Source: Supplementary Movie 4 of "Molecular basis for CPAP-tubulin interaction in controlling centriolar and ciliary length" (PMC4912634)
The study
The authors examine how CPAP binds tubulin through its PN2-3 domain, and express normal or point-mutated CPAP in cultured human cells and in flies to ask what this binding does for centrioles and cilia, which are built from microtubules.

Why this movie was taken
It is a control recording, made for comparison with cells expressing a CPAP mutant (not shown here). Living RPE1 cells (a human cell line) express wild-type CPAP tagged with GFP; the caption says stably, the main text describes inducible expression. There is a single greyscale panel, in which the GFP signal is tagged CPAP. A square drawn on the frames marks the centrioles being followed; signal outside the square is not identified by the caption. Time-lapse fluorescence microscopy, 63x oil objective, one frame every 5 min, 97 frames; the printed clock (hr:min) runs from 00:00 to 08:00. Scale bar 5 µm.

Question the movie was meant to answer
What do the CPAP-GFP-labelled centrioles, and in particular their length, do over several hours in cells expressing wild-type CPAP?

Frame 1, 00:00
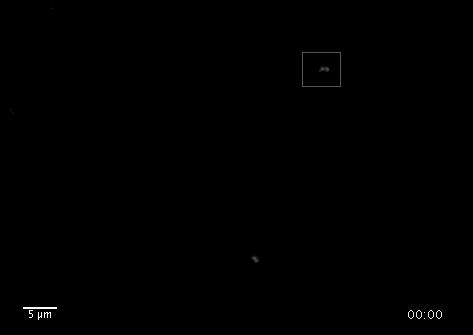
The RPE1 cell keeps its centrioles, barrels of nine microtubule triplets normally about half a micrometre long, at the centrosome, where they organise pericentriolar material and can template a cilium. In cycling cells each centriole normally builds one new partner at its side during S phase, and that daughter then lengthens slowly through G2. CPAP helps set how far it grows: other work shows that excess CPAP makes overlong centrioles, and that its PN2-3 domain binds tubulin and can cap the microtubule plus end, probably making tubulin addition slow and controlled. This control asks how centrioles behave when that binding is intact, though the tagged protein adds to whatever CPAP the cell already makes.

At the start, wild-type CPAP-GFP is concentrated at small foci, with almost no visible signal in the cytoplasm, as expected for a protein recruited to centrioles. The followed centrioles form a short, two-lobed group roughly 1.5 µm across, most simply two neighbouring centrioles or centriole pairs. A second compact focus lies some 30 µm away, probably another cell's centrosome. No long filament extends from either, but light blur prevents true length from being read, and without a DNA or cell-cycle marker the stage is unknown.

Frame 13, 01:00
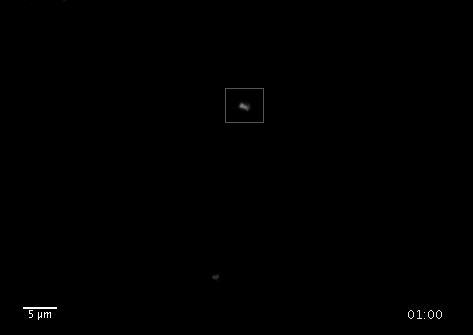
The RPE1 cell carries its centrosome along while the centrioles keep their compact form. Over the hour the boxed group travels about 13 µm fairly steadily, and the other focus about 6 µm, most of it sideways in the first 20 minutes. Such different courses cannot come from stage drift alone, so at least one cell probably crawled or repositioned its centrosome. Dynein pulling on centrosomal microtubules is known to do the latter, but neither cell outline nor nucleus is visible to separate the two.

The group's long axis swings from roughly crosswise to upright by 00:20 and back by 00:50, while its two lobes stay within about 1–1.5 µm of each other. The centrioles are therefore turning or shifting about one another, probably still linked or held in shared pericentriolar material; changing tilt alters their apparent length. Their total CPAP-GFP signal rises by roughly 60% between 00:05 and 01:00 while the other focus dims slightly, so the gain is not a change across the whole field. It could mean CPAP recruitment, or a local change of depth and focus. No sustained elongation appears, although one hour is short for slow centriole growth.

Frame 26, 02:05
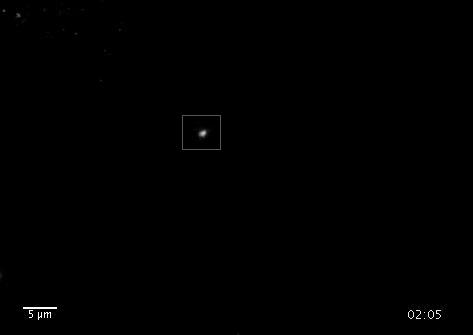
The centrosome keeps turning and travelling, and its centrioles stay short. Their two CPAP-GFP lobes tilt one way at 01:00, the other way by 01:30, stand nearly upright at 01:35, lie side by side about 1 µm apart at 01:45, steepen again by 01:50, then merge into one brighter spot by 02:05. The spot's peak brightens by about a quarter, yet the total signal stays nearly level from 01:50 to 02:05, so the pair has most likely turned until one centriole lies above the other rather than gaining CPAP; closer packing could contribute. The smaller outline is therefore no evidence of shortening, just as the faint projection at 01:50–01:55, gone by 02:05, is no evidence of growth.

The boxed centrosome moves about 7 µm, slowing at the end. The other focus, itself double at 01:10 and 01:20, as a centriole pair would be, moves about 9 µm in a different direction, mostly before 01:30, and is leaving the field. Dim puncta gather in one corner from about 01:55, perhaps belonging to an arriving cell; whether they are CPAP-containing particles or autofluorescent vesicles is unknown.

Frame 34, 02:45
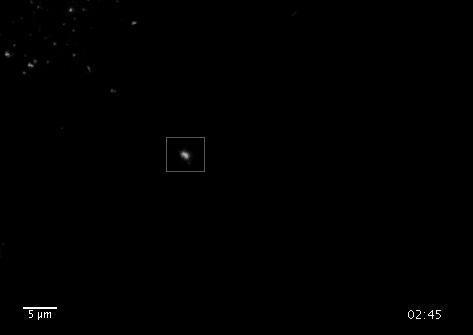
The centrioles keep turning as a compact group. Their merged CPAP-GFP spot is nearly round at 02:10, stretches upright by 02:20–02:25, and from 02:30 lies along a diagonal opposite to its slight tilt at 02:05. Return of an elongated outline within 10–15 minutes fits a tightly held pair swinging back toward the image plane and supports the earlier overlap reading. Centriole growth would be expected to add length slowly and keep it. The outline stays near 1–1.5 µm, blur included, so no net elongation is evident. A faint dot off one end at 02:30 is not clear at 02:40, and a weak projection shows there at 02:45; a centriolar satellite or a partly defocused centriole is more likely than a growing filament.

The centrosome moves about 4 µm, roughly its previous pace. The nearby puncta become brighter and more numerous, reach further into the field and rearrange between frames, as mobile vesicles or particles in an arriving cell might; their identity remains open.

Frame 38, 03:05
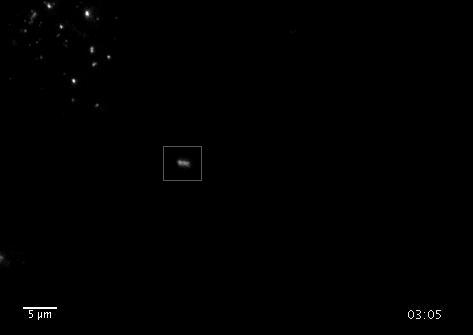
The centrosome has turned its centrioles broadside to the image plane, which probably explains why they now look longer without needing growth. The diagonal CPAP-GFP group steepens at 02:50, flattens and resolves into two lobes at 02:55, tilts again at 03:00 and lies almost crosswise at 03:05, about 2 µm long overall. Most of the gain comes in the single five-minute step to 02:55, and the span then holds to 03:05. The peak dims as the group spreads while its total signal changes by only about a tenth, as expected for two overlapping centrioles separating in projection. They could also have moved slightly apart. Tubulin addition is normally too slow for such a jump, but only a lasting increase would separate growth from tilt.

The centrosome drifts about 1 µm one way, then reverses and shifts, ending only some 1.2 µm away, so its travel has become local wandering, perhaps under changing microtubule forces. The scattered puncta brighten and rearrange without approaching it; they are too numerous to all be centrioles of one normal cell, favouring vesicles or CPAP-containing particles.

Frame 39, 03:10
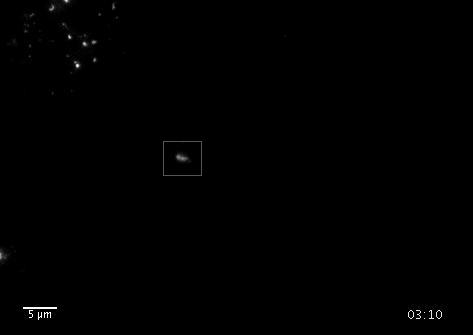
The centrosome holds its centrioles broadside. Their CPAP-GFP still forms a nearly crosswise group about 2 µm long, with uneven lobes and a slight bend, so the abrupt lengthening seen by 02:55 has levelled off rather than continued. That favours a change in tilt or spacing over tubulin addition, although a quarter of an hour is too short to test slow growth. A faint extension now trails from one end; like the earlier transient projections, it could be a satellite or a partly defocused centriole, and only persistence would make a growing tip likely. The whole group shifts about 0.8 µm, consistent with the local wandering already seen.

The scattered puncta rearrange, and the nearest clear one is now about 19 µm from the centrosome instead of about 15 µm, suggesting that the particles or the cell carrying them moved away; individual matches are uncertain across five minutes. A focus at the field margin brightens, probably by moving into view or focus, but its identity is unknown.

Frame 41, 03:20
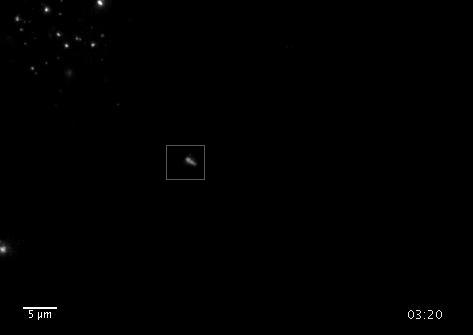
The centrosome keeps its centrioles broadside while turning them slowly in the image plane. The CPAP-GFP group rotates in the same sense over both steps, by roughly 20° in all, and shifts about 1.4 µm, so it moves as one linked body. Its length stays near 2 µm and has now held for 25 minutes since the jump at 02:55. A stable plateau favours a lasting change in tilt or spacing over continuing tubulin addition. The lobes now blend into a straighter, tapering rod, though, so one longer centriole within the group cannot be excluded. The faint extension from 03:10 is gone by 03:15, arguing against a growing tip.

Among the scattered puncta, a beaded streak about 2 µm long appears only at 03:15. It could be a vesicle hauled along a microtubule during acquisition or a short-lived tubule, which would fit membrane traffic better than centrioles. The focus at the margin moves about 1 µm further into view, probably carried by its own cell.

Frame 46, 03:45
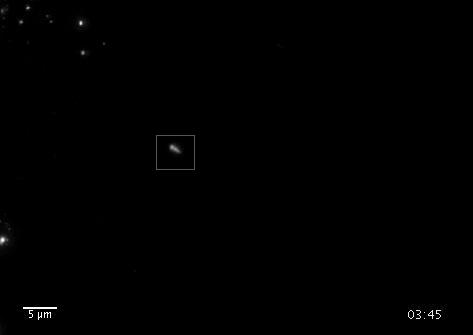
The centrosome carries its centrioles as one compact, linked body, and they do not measurably lengthen. The CPAP-GFP group is shorter and flatter at 03:25, then swings back by 03:45 to nearly its 03:20 tilt, so it is rocking rather than continuing the earlier one-way turn. Its length returns to just under 2 µm and has shown no net gain in the 50 minutes since 02:55. That further favours tilt or spacing as the cause of the earlier jump, although very slow growth would be lost in the blur.

The centrosome first wanders, about 1 µm out by 03:30 and back by 03:40, then shifts some 2.5 µm in five minutes. The marginal focus moves less and in a different direction, so stage drift alone cannot explain this; cell crawling or microtubule pulling could.

The scattered puncta thin out and retreat toward the field edge, probably as their cell withdraws. Faint dots around the marginal focus could be centriolar satellites or vesicles; in other human cells, overexpressed GFP-CPAP forms vesicle-like puncta (PMC8209166).

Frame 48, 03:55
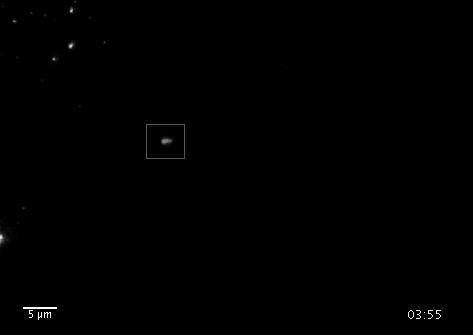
The centrosome is turning its centrioles again while keeping them together and without lengthening them. The CPAP-GFP group swings from a clear diagonal at 03:45 to nearly crosswise at 03:55, about 35–40° in one sense, with the broader lobe still leading into the narrower one. The centrioles therefore probably turn as a linked unit. Their combined length goes from about 2 µm to slightly less, and the signal dims a little, more likely a small change in tilt or focus than disassembly or loss of CPAP.

The centrosome travels about 1.7 µm at an even pace, slower than its last jump, while the marginal focus hardly moves.

The scattered puncta have not kept retreating, so the earlier idea that their cell is withdrawing is weakened. One dim dot stays almost fixed while brighter ones change places by micrometres, favouring individually transported vesicles or particles over movement of a whole cell.

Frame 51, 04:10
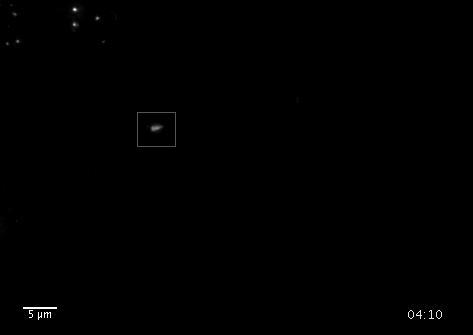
The centrosome moves steadily with its centrioles as one linked unit, still with no measurable lengthening. It covers about 2.4 µm in a nearly constant direction, with steps growing from roughly 0.6 to 1 µm. This looks more like directed crawling or sustained microtubule pulling than the earlier back-and-forth wandering. The CPAP-GFP group tilts progressively to about 20–25° from crosswise by 04:05, then swings partly back by 04:10. Its lobes separate more clearly at 04:05 and blend again afterwards, as a slight change in tilt or focus would produce. Their combined length stays between about 1.7 and 2 µm, so 75 minutes after the 02:55 jump there is still no sign of progressive growth.

The marginal focus fades to a faint glow by 04:10 while the dot beside it also dims. Its centrosome has probably left the field or focal plane; this is not evidence that CPAP was lost. The scattered puncta keep rearranging and their near edge draws back, but individual identities cannot be traced across five-minute gaps.

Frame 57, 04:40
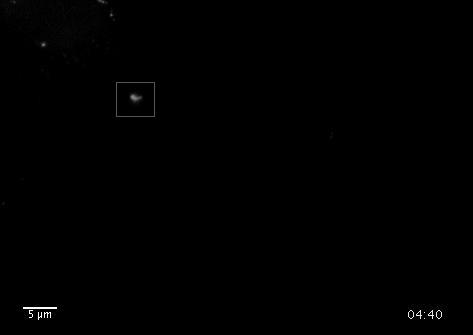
The centrosome stalls, then makes its most sustained move since the first hour, so the steady run in the last note was not continuous. It covers only about 1 µm from 04:10 to 04:20, then about 5 µm toward the scattered puncta by 04:40, with the largest step, roughly 2 µm, between 04:25 and 04:30. A very faint dot across the field drifts the opposite way, which rules out stage drift as the only cause; crawling or a change in microtubule pulling remain possible.

The centrioles swing through crosswise to the opposite tilt by 04:25 and end as a bent group, a broad CPAP-GFP lobe joined to a narrow one. The bend suggests two linked centrioles meeting at an angle, weakening the single-long-centriole alternative. Their span dips at 04:30 and returns to about 1.8 µm, so there is still no net lengthening.

The bright puncta become fewer and a faint haze surrounds them from about 04:20, probably the cytoplasm or out-of-focus signal of a cell there.

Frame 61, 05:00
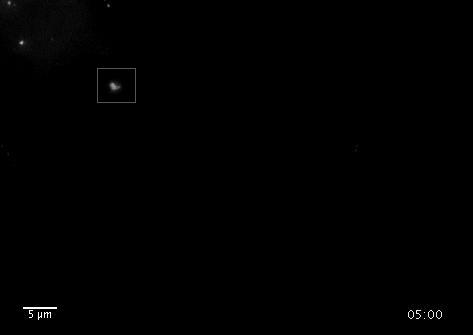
The centrosome now travels steadily, carrying its centrioles about 3.6 µm further toward the puncta-bearing region in near-equal steps of roughly 0.9 µm, where the previous run was uneven. About 11 µm per hour is plausible for a crawling RPE1 cell, although sustained microtubule pulling inside a stationary cell would look the same here. The very faint dot across the field goes about 4 µm the opposite way, so the whole field is not simply drifting.

The CPAP-GFP group keeps its broad and narrow lobes meeting at an angle, flattening briefly at 04:50 and bending again by 04:55. Return of the same bend strengthens the reading of two linked centrioles; they could be a mother and its daughter, but blur prevents telling. Their span stays near 1.8–1.9 µm, giving no sign of elongation.

The haze persists around a few bright puncta, which still change position too irregularly to be traced as individuals.

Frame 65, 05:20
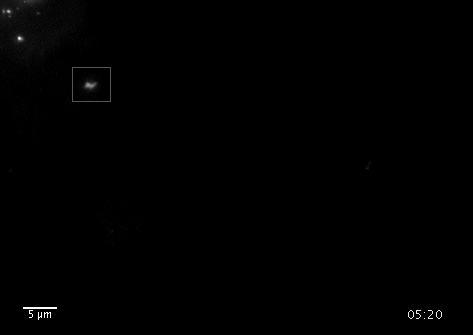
The centrosome keeps up its steady travel, while its linked centrioles rotate without lengthening. It covers another 3.5 µm or so in steps of about 0.8–1.1 µm, so this directed run has now lasted well over half an hour, more like sustained crawling or pulling than local wandering. The narrow CPAP-GFP lobe swings from one side of the broad lobe's axis to the other, mainly between 05:05 and 05:10, and by 05:20 the group forms a shallow bend. Their span stays near 1.8–2 µm. Two centrioles pivoting together or tilting through the focal plane would explain this; a growing filament would not.

The very faint signal across the field is a closely spaced double dot that moves about 3 µm away as a unit, so it could be the centriole pair of another, weakly expressing cell.

Among the scattered puncta, one bright dot per frame appears up to 7 µm from its predecessor and ends near where it began. If it is one particle, back-and-forth microtubule transport is plausible, but a swap between particles cannot be excluded.

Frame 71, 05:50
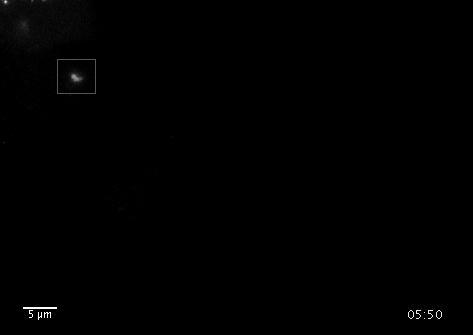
The centrosome loses its steady pace, so the directed run does not last, and its centrioles still do not lengthen. It advances about 0.7 µm by 05:25, almost stops until 05:30, steps roughly 0.9 µm by 05:35, then slows to about 0.3–0.5 µm per frame. The total, near 2.4 µm in half an hour, is about half the previous speed; intermittent crawling or a shift in the balance of microtubule pulling would explain it.

The CPAP-GFP group nearly straightens by 05:30, becomes compact and V-shaped by 05:40, then opens into a bent form with the broad lobe now lying diagonally. Its span dips to about 1.6 µm and returns to about 1.9 µm, as two linked centrioles turning through the focal plane would produce. Lasting growth would not reverse like this.

The faint double dot across the field drifts on and disappears by 05:45, probably by leaving focus. One bright punctum appears within about 7 µm of the centrosome at 05:40 and is gone at 05:45, fitting a mobile particle better than a centriole.

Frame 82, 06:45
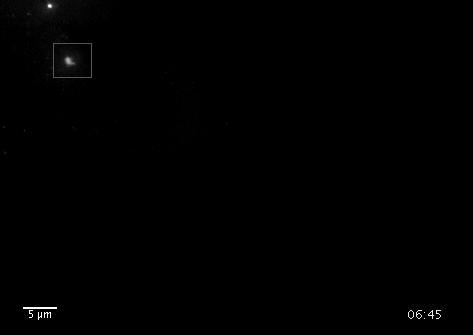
The centrosome has slowed to a creep while its centrioles keep pivoting without lengthening. It is almost stationary until 06:00 and then advances unevenly, about 2.7 µm net in 55 minutes, with its quickest stretch around 06:20–06:35. The slowdown noted at 05:50 therefore lasted, as expected if crawling weakened or microtubule pulling became more balanced. The bent CPAP-GFP group turns steeper by 06:10, is steepest around 06:15–06:20, then tips back to a diagonal and ends as a broad lobe with a short side arm. Its span reaches about 2 µm and falls to roughly 1.7 µm, so this is again a change of angle between linked centrioles rather than tubulin addition. The total CPAP-GFP signal meanwhile rises by about a tenth; more CPAP or light from just outside the focal plane could each add this without longer centrioles.

A very faint, intermittent arc appears on the far side of the area next to the centrosome from about 06:10, possibly the first sign of the followed cell's cytoplasm.

Among the neighbouring puncta, two close bright dots at 06:10 give way to one bright spot that stays about 8–9 µm from the centrosome. It moves slowly enough to be probably one object: another cell's centriole pair turning into overlap is possible, as are clustered vesicles. Its brightness alone cannot decide.

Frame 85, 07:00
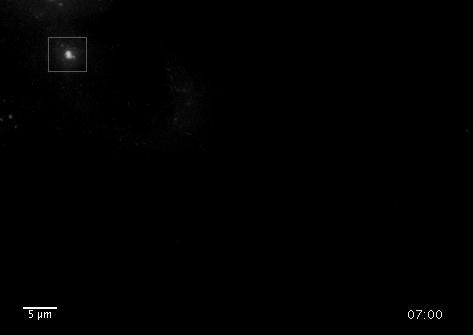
The followed cell shows more of its surroundings, while its centrioles stay short and linked. The haze, barely visible at 06:45, strengthens by 07:00 and curves around a dark oval about 13 µm across, with the centrosome beside it. The oval is probably the nucleus, excluding signal that fills the cytoplasm, and a centrosome close to the nucleus is usual in interphase RPE1 cells. The centrioles' own total CPAP-GFP signal rises by nearly a fifth over the same 15 minutes, with a growing glow around them. Rising CPAP-GFP could explain both, but so could a small focus shift, with autofluorescence adding to the haze.

The centrosome still creeps, about 1 µm net, while the haze hardly shifts, so some of this movement may be within the cell. The narrow CPAP-GFP lobe swings nearly into line with the broad one at 06:50, then back to a side arm. The span stays near 1.7 µm, giving no sign of elongation.

The bright neighbouring spot remains single and compact until it reaches the field margin at 06:55 and leaves, so its identity stays unresolved. Puncta at the side margin keep rearranging, as mobile vesicles would.

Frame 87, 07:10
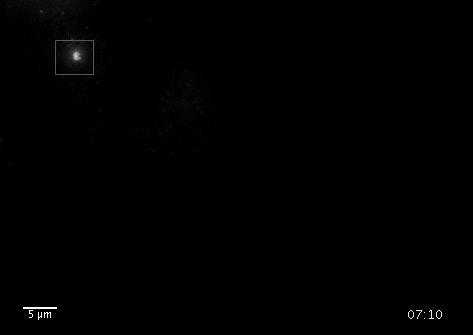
The centrosome keeps its centrioles together and turns them into a more compact arrangement, again without lengthening them. The narrow CPAP-GFP lobe draws in against the broad one by 07:05, and by 07:10 the two form a notched, C-like group with a span of about 1.5 µm, slightly less than before. Two linked centrioles tilting toward overlap explain this better than shortening. A soft glow surrounds them, which could be defocused centriole light or CPAP in the pericentriolar material.

The centrosome shifts about 0.6 µm by 07:05, then about 1.2 µm toward the presumed nucleus, faster than its recent creep. The haze on the far side of that dark oval does not move with it, so at least part of this is probably repositioning inside the cell, perhaps by microtubule forces.

That haze weakens by about 40%, so much of its earlier brightening was probably a focus shift. The centrioles' total CPAP-GFP signal still rises by nearly a fifth while the haze falls, so the two do not simply follow each other: either CPAP keeps accumulating there or the focus now favours their depth. The bright puncta at the side margin reduce to one by 07:05 and almost vanish by 07:10, as mobile particles leaving the field or focus would.

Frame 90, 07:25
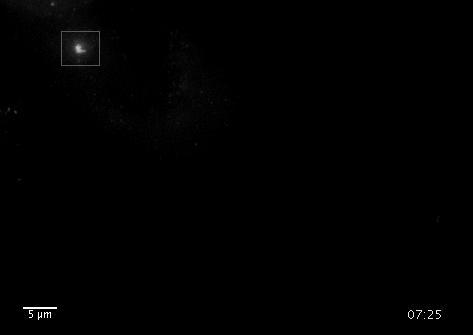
The centrosome is reopening its linked centrioles rather than growing them. From the notched group at 07:10, the narrow CPAP-GFP lobe emerges by 07:15 and extends sideways by 07:25, forming a clear L with the broad lobe. The span recovers to about 1.8–1.9 µm, within its earlier range. This rapid return supports tilt as the cause of the compaction and again fits two centrioles held at an angle, perhaps mother and daughter, although blur hides the true length of either.

The centrosome moves about 0.5–0.8 µm per frame, first sideways and then back, for a net shift of only about 1 µm, so its move toward the presumed nucleus has not become a directed run. Faint dots within about 2 µm of it at 07:15–07:20 could be centriolar satellites.

The perinuclear haze returns, as do the puncta at the field margin, one bright cluster giving way to two dots by 07:25. A focus shift could explain both returns, so the puncta's near-disappearance at 07:10 probably did not mean that they had left for good.

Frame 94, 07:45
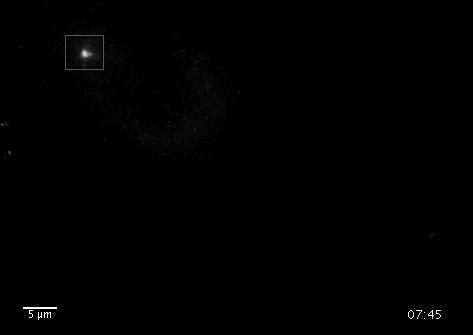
The centrosome keeps its two centrioles linked at an angle and swings the narrow one out and back, so they still do not lengthen. The CPAP-GFP side arm is most drawn out at 07:35, for a span of about 2.2 µm including its faint tip, then shortens by 07:40 and stays short, leaving about 1.7 µm at 07:45. This reversal within minutes fits tilt through the focal plane; lasting tubulin addition should not retract like this. Their total CPAP-GFP signal stops rising and dips by about a tenth as the arm withdraws, so the late brightening does not continue here.

The centrosome shifts about 0.4 µm by 07:30, pauses, then moves about 0.7–0.8 µm per frame from 07:35. The haze around the presumed nucleus shifts in broadly the same direction, so this time cell crawling may carry nucleus and centrosome together, although the haze is too diffuse to measure well.

Across the field, a faint double dot moves about 2.5 µm on a different course, so drift alone cannot explain everything. It turns from upright to nearly side by side, as another cell's centriole pair could. Puncta at the margin regroup between frames, as before.

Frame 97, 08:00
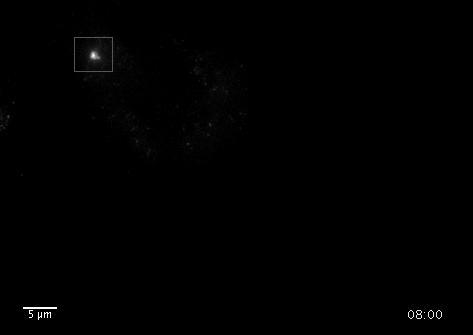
The followed cell ends the recording with its two centrioles still short and linked. Their CPAP-GFP outline is compact at 07:50, shows a clearer side arm at 07:55, then closes again by 08:00. Its span is about 1.5–1.7 µm, close to its starting value, so the cell shows no measurable elongation over eight hours, although the total CPAP-GFP signal in the group is now roughly three to four times that at 00:05. More CPAP at short centrioles, or more light collected as depth and focus changed, could explain this. The unchanged span fits wild-type CPAP keeping tubulin addition controlled, but one control cell, unstaged and viewed through blur, cannot prove it or exclude very slow growth.

The centrosome barely moves until 07:50, then shifts about 0.5–0.7 µm per frame toward the presumed nucleus, so the earlier stretch of travel did not continue smoothly.

The haze around that nucleus resolves into fine puncta by 08:00, so part of it is probably vesicles or CPAP-containing particles rather than purely diffuse protein; a focus shift may have revealed them. The double dot across the field brightens and closes up at 07:50, then vanishes, more likely by leaving focus than by losing CPAP.

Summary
An RPE1 cell's centrosome holds centrioles, microtubule barrels whose growth CPAP helps control; other work shows that excess CPAP makes them overlong (PMC11756378). Here wild-type CPAP-GFP stays concentrated on one compact group, most simply two linked centrioles or centriole pairs. The group begins as two lobes spanning about 1.5 µm (00:00), merges into one spot (02:05–02:10), lengthens abruptly to nearly 2 µm (02:55), and keeps changing between bent, V- and L-shaped forms (04:40–07:45). It ends at about 1.5–1.7 µm (08:00). Rapid, reversible changes fit centrioles pivoting and tilting through the focal plane better than tubulin addition. The group's total CPAP-GFP signal rises meanwhile, mainly before 02:00 and from about 05:00 to 07:15, to roughly three to four times its early value.

The centrosome travels tens of micrometres: quickly in the first hour, locally around 03:05–03:40, steadily around 04:30–05:20, then slowly. Crawling and microtubule pulling probably both contribute. Late haze and puncta outline a dark oval beside it, probably the nucleus (faintly from 06:10, clearly at 07:00 and 08:00). No division or lasting separation of the centrioles is seen.

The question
The centrioles stay short, linked and mobile, with no measurable net elongation over eight hours. The 00:00 and 08:00 frames show similar spans. The average span does rise from about 1.5 µm in the first two hours to about 1.7 µm after 02:55, but in one step followed by a plateau, and the largest spans in each hour differ little, about 1.7 µm early and 1.7–1.9 µm later. The most drawn-out shape, about 2.2 µm at 07:35, reverses within ten minutes.

The movie answers the question partly. It clearly shows that no long CPAP-GFP filament forms in this cell. However, blur and tilt hide growth of a few tenths of a micrometre, individual centrioles cannot be measured, and the cell-cycle stage is unknown. The paper's companion movies, measured the same way, support the reading: a second control stays near 1.0–1.4 µm, whereas a cell with the EE343RR mutant goes from about 1.8 to about 2.8 µm within some four hours and grows visible rods. A few cells, with unmatched expression levels, still cannot show that tubulin binding by CPAP alone limits length.

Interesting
First, the boxed CPAP-GFP signal rises about three- to fourfold while its span hardly changes. CPAP may accumulate without lengthening centrioles, especially if expression was still rising. In the first hour the neighbouring focus dims slightly instead, so that early rise is not field-wide. The group also looks broader rather than sharper late on, so better focus alone is unlikely, but overlap and out-of-plane light could contribute. My confidence is moderate for the rise and low for its cause. Integrated intensity from full z-stacks, with a constant centriole reference marker, would test this.

Second, the two lobes keep turning relative to each other yet remain together, and the group often bends. They could be engaged mother and daughter centrioles, or two centrioles joined by a flexible linker; in other RPE1 cells linked centrosomes lie about 1 µm apart on average (PMC4441491). I am fairly confident of the linkage, but not of its type. Three-dimensional super-resolution imaging with mother-centriole and linker markers, plus linker depletion, would separate these.

Third, numerous bright puncta rearrange near the field edge, and finer ones appear around the presumed nucleus. They could be CPAP-containing satellites, transported vesicles or autofluorescence; in other human cells overexpressed GFP-CPAP forms vesicle-like puncta (PMC8209166). Mobility is fairly certain, identity is not. Imaging untagged cells, co-labelling PCM1 and lysosomes, faster tracking and nocodazole treatment would test these possibilities.

